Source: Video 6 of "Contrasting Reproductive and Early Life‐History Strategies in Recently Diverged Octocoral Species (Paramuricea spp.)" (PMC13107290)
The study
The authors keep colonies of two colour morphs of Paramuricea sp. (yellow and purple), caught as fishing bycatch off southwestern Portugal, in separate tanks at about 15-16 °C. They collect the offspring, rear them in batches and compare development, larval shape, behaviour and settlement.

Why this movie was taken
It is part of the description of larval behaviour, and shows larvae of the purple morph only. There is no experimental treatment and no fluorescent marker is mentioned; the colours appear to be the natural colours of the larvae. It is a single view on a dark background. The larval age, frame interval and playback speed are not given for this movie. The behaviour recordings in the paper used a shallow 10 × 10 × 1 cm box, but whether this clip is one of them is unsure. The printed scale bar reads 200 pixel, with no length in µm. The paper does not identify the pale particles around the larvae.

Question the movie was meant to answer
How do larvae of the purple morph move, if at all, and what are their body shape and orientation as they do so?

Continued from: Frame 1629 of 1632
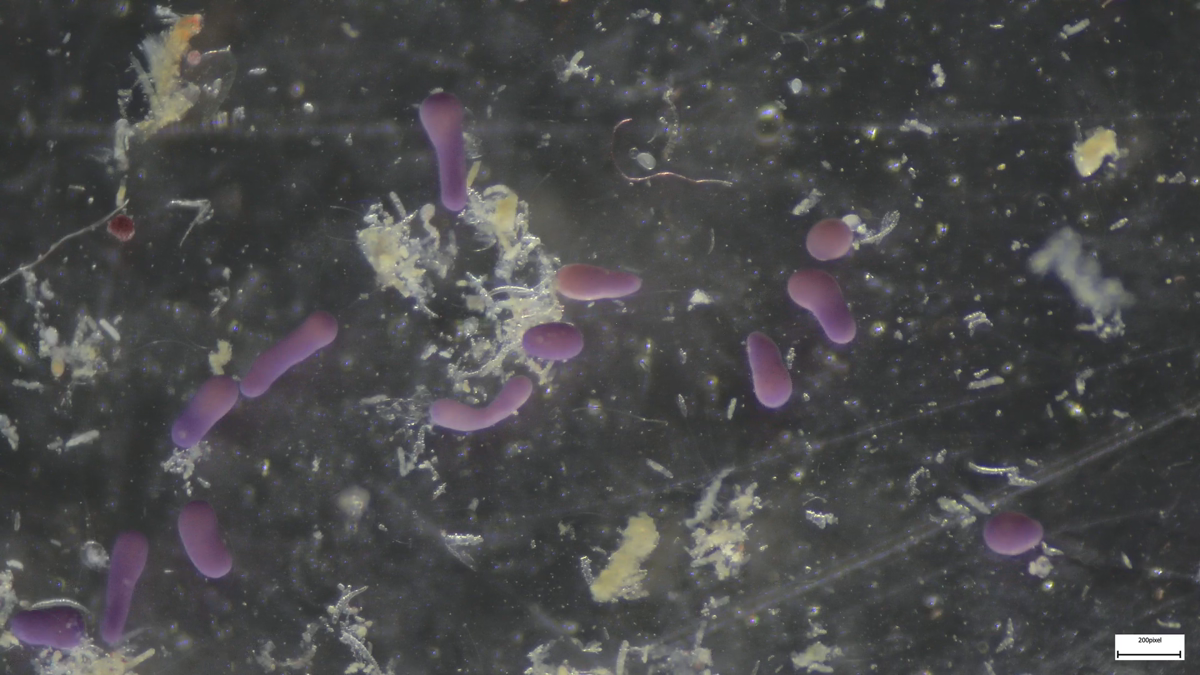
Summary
Purple-morph larvae are planulae, and in other octocorals a ciliated epithelium propels such bodies while yolk feeds them. Cilia are not resolved here, but larvae moving in different directions past still debris, and a loose particle carried round one larva (409–613), point to self-propulsion. Activity was uneven throughout. Between frames 1 and 409 one larva crossed a neighbour and then swam four to five body lengths on a weaving path, leaving view by about frame 505. The right-hand larva swam in a tight circle, nearly two turns by frame 910, and the upper-left larva turned by about 140° while tipping up and lying flat again. Most rods and clubs rested. From late in the 817–929 interval, repeated dish movements carried larvae and debris together, and quick rocking then looked passive. In the steadier stretches, a club and a pear-shaped larva glided broad end first (1013–1197), a rod covered about three body lengths (1213–1397), and four larvae moved near the central debris (1405–1609). By frame 1629 the rod was mostly turning. The crescent and the oval kept their places, the debris-held club barely shifted, and no larva settled.

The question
The movie answers this partly. Larvae move, probably by cilia, in slow glides, arcs, tight circles and one strongly weaving course; many rest. The first swimmer's shadow on its neighbour places it above the floor, but most others could be swimming just off the floor or gliding along it. Larvae of the related Paramuricea clavata stayed mostly on the bottom, crawling or sinking without swimming (PMC7581755). Bodies are ovals, rods, clubs, pears and bent crescents, although tilt changes the outline, as when the pear becomes nearly round by frame 1609. The broader end led in every moving larva whose ends could be told apart, best seen in 1013–1197, 1213–1397 and 1405–1609; it is presumably aboral, but no marker confirms this. Headings differ, with no shared orientation. Absolute speed, vertical position and rolling cannot be determined, because timing and physical scale are missing and there is one view. Dish movement also obscures weak swimming.

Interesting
1. Some larvae turn with little travel (frames 1–929; the rod at 1609–1629). The right-hand larva keeps its body along its path and the same end in front, on loops about half a larval length across, so uneven ciliary thrust probably makes it circle. I am fairly confident the turning is active, but not of its function. Side-view, high-speed imaging with tracer beads, over bare and conditioned surfaces, could test this.

2. One club swings about its narrow end in debris (1197–1405) while its broad end stays free, and that tip slips out by only about a tenth of a body length between frames 1097 and 1629. Mucus or entanglement may hold the presumed oral end. I am moderately confident of a light hold, but not of its cause. Gentle flow, mucus staining and clean-dish controls could separate these.

3. The crescent keeps its bend from about frame 969 to the end, while the bent larva stays curved as it moves (1405–1609). Sustained one-sided contraction or asymmetric growth could explain this. I am confident the bend persists, but unsure why. A muscle relaxant such as magnesium chloride, followed by actin staining, would help: straightening would favour contraction.

